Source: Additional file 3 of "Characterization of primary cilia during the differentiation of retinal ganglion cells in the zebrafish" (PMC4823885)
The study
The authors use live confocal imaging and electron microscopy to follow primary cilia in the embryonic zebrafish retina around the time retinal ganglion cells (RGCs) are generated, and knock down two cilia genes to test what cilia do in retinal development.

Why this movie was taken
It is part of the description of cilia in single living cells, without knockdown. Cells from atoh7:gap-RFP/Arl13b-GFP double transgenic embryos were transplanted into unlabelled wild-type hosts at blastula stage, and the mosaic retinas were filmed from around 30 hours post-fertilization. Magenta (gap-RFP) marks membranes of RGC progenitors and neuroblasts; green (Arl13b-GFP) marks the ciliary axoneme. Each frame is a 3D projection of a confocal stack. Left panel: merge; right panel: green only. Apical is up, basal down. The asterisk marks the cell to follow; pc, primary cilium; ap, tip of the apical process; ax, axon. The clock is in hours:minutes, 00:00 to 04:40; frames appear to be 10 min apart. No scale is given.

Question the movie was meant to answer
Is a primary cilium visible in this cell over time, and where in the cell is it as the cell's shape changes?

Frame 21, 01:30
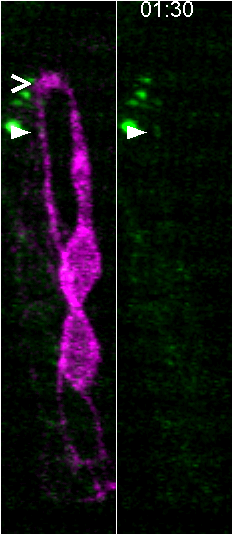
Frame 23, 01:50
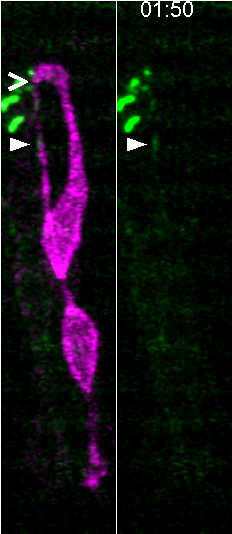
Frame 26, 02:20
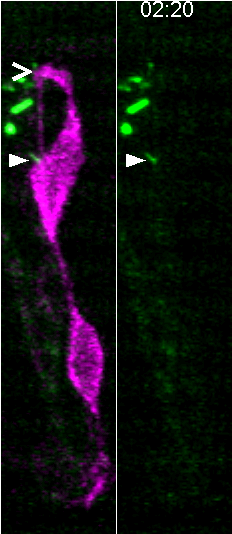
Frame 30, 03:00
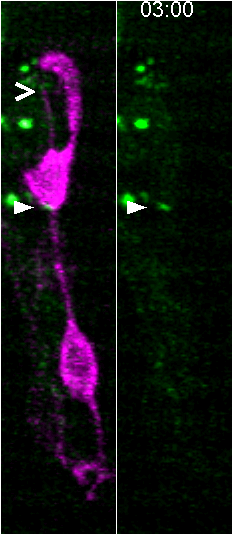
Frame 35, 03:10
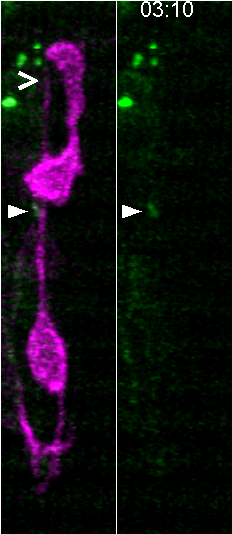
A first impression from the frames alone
The primary cilium travels down the apical process while the apical tip is still in place. Seen: the Arl13b-GFP spot or rod lies just under the tip at 01:20 and gets progressively farther from it, with one brief reversal at 02:00, reaching the basal edge of the sister soma by 02:50 while the tip stays near the apical surface. By 03:10-03:30 it lies on the exposed process. The marked soma hardly moves meanwhile, so neither tip retraction nor soma translocation accounts for the early descent. Known: in detaching neurons the centrosome or cilium is usually described at or close to the retracting apical tip. Inference: the basal body may be released from the apical domain and moved actively, perhaps by dynein or microtubule pulling from the soma. Doubt remains where the signal crosses the sister soma (02:20-03:00).

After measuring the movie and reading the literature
Cilium leaves before the cell lets go
In the one newborn fish retinal neuron filmed here, the cilium slides down toward the cell body for over an hour while the top of the cell still appears to reach the apical surface; the movie's own paper already reports this, in two of six cells.

A newborn retinal ganglion cell lets go of the apical surface and pulls in its apical process. Its centrosome, the base of the primary cilium, was found at the retracting tip in 20 of 20 zebrafish cells. The reader noticed that here the cilium goes down first.

What cannot be tested comes first: there is no centriole marker, no perturbation and no depth information in the movie. The cause of the movement is therefore unknown.

In the one marked cell, the movement is there. From 01:20 to 02:50 the cilium goes from 124 to 201 px, while the authors' tip mark stays high, 83 to 74 px, and first drops at 03:00. Their distance grows from 41 to 128 px. Measured from the sister's endfoot, the cilium descends 95 px and the soma's basal pole 25 px, so drift and soma movement are not the main cause. My first tracking followed the authors' arrows. A search without them found the spot in 8 of 10 images, in 0 of 8 earlier images and in 0 of 22 control bands.

Several results weaken the reading. Until 02:10 the trend is small and not significant, with a reversal at 02:00. The spot is first seen already below the tip. Most descent happens as it crosses the sister soma in projection; it enters and leaves in line with the process, so a switch of identity is unlikely but possible. Other green spots sit near the upper process in five images, so something may remain at the tip. The membrane label above and below the cilium changes sign between images, so an early withdrawal leaving a thin filament is not excluded. In chick, the centrosome moves basally through such a thinned bridge.

Of the four other movies I opened, only MOESM2 follows a cell through detachment, and it does not show this: its cilium reappears close to the retracting tip.

The source paper already reports the finding and cites this movie: in two of six cells the cilium moved basally before retraction began, and the tip later reached it. Figure 4 marks those two among 24 cells, and its second row fits this movie. The discussion says that the cilium remained apical throughout retraction in all cells, and the summary diagram leaves the shift out; I found no plot of the distance.

Verdict: a true observation in one cell, already in the source paper, with an untested mechanism. Low interest.

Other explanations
Probabilities overlap and do not sum to one.
1. Early withdrawal leaving a thin membrane filament above the cilium, about 30%. For: label above is dimmer than below at 01:50 (306 v 507) and 02:10 (372 v 673); chick precedent. Against: the opposite at 01:20, 01:30, 01:40 and 02:00 (525 v 460; 649 v 460; 783 v 597; 692 v 452); no clear fall of the upper filament from 01:50 to 02:50. Not excluded.
2. Identity switch to the sister's or a neighbour's cilium at 02:20-03:00, about 15%. For: overlap in projection and nearby green objects. Against: continuous positions and alignment with the process.
3. The cell's centrosome stays at the tip while another Arl13b object moves, about 10%. For: extra spots on the upper process in 5 images. Against: they form no continuous track and lie near neighbours' cilia. Needs a centriole marker.
4. Push by the sister soma passing apically, about 10%. For: timing, sister soma centre 191 px at 02:10, 169 px at 02:50. Against: the cilium moves the other way.
5. Drift or soma translocation as the main cause: rejected; soma accounts for at most 25 of 95 px.

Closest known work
PMC4823885 (opened): the source; the same cell and claim, 2 cells. Left as new: only the measured distance, in one cell.
PMC5653239 (opened): nearest independent result. Chick neural tube centrosome moves basally late in delamination, in 10 cells within a thinned membrane bridge, dependent on actomyosin and microtubules. Same direction; differs in tissue, marker and in being described at the apical constriction.
PMC1636330 (opened): zebrafish RGC centrosome stays at the retracting tip in 20 of 20 cells; no early departure reported.
PMC7252506 (opened): chick Arl13b particle retained in 46 of 51 cells after abscission, at the tip of the withdrawing process; differs in timing and position.

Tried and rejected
Drift and soma movement as cause: rejected. Splicing: held frames only. Arrow-guided tracking bias: rechecked without arrows, 8 of 10 images. Membrane-label step above versus below the cilium: changes sign between images and is contaminated by the sister soma after 02:20, so it decides nothing. The control band in a check tests chance spots only, not neighbours' cilia. The endfoot detector has a search limit at row 30, reached from 03:40, so later endfoot-relative values are not used. Soma pole failed at 00:00 and 00:10. Upper-filament values are partly unreliable because of tracing failures (for example 00:20, 03:40).

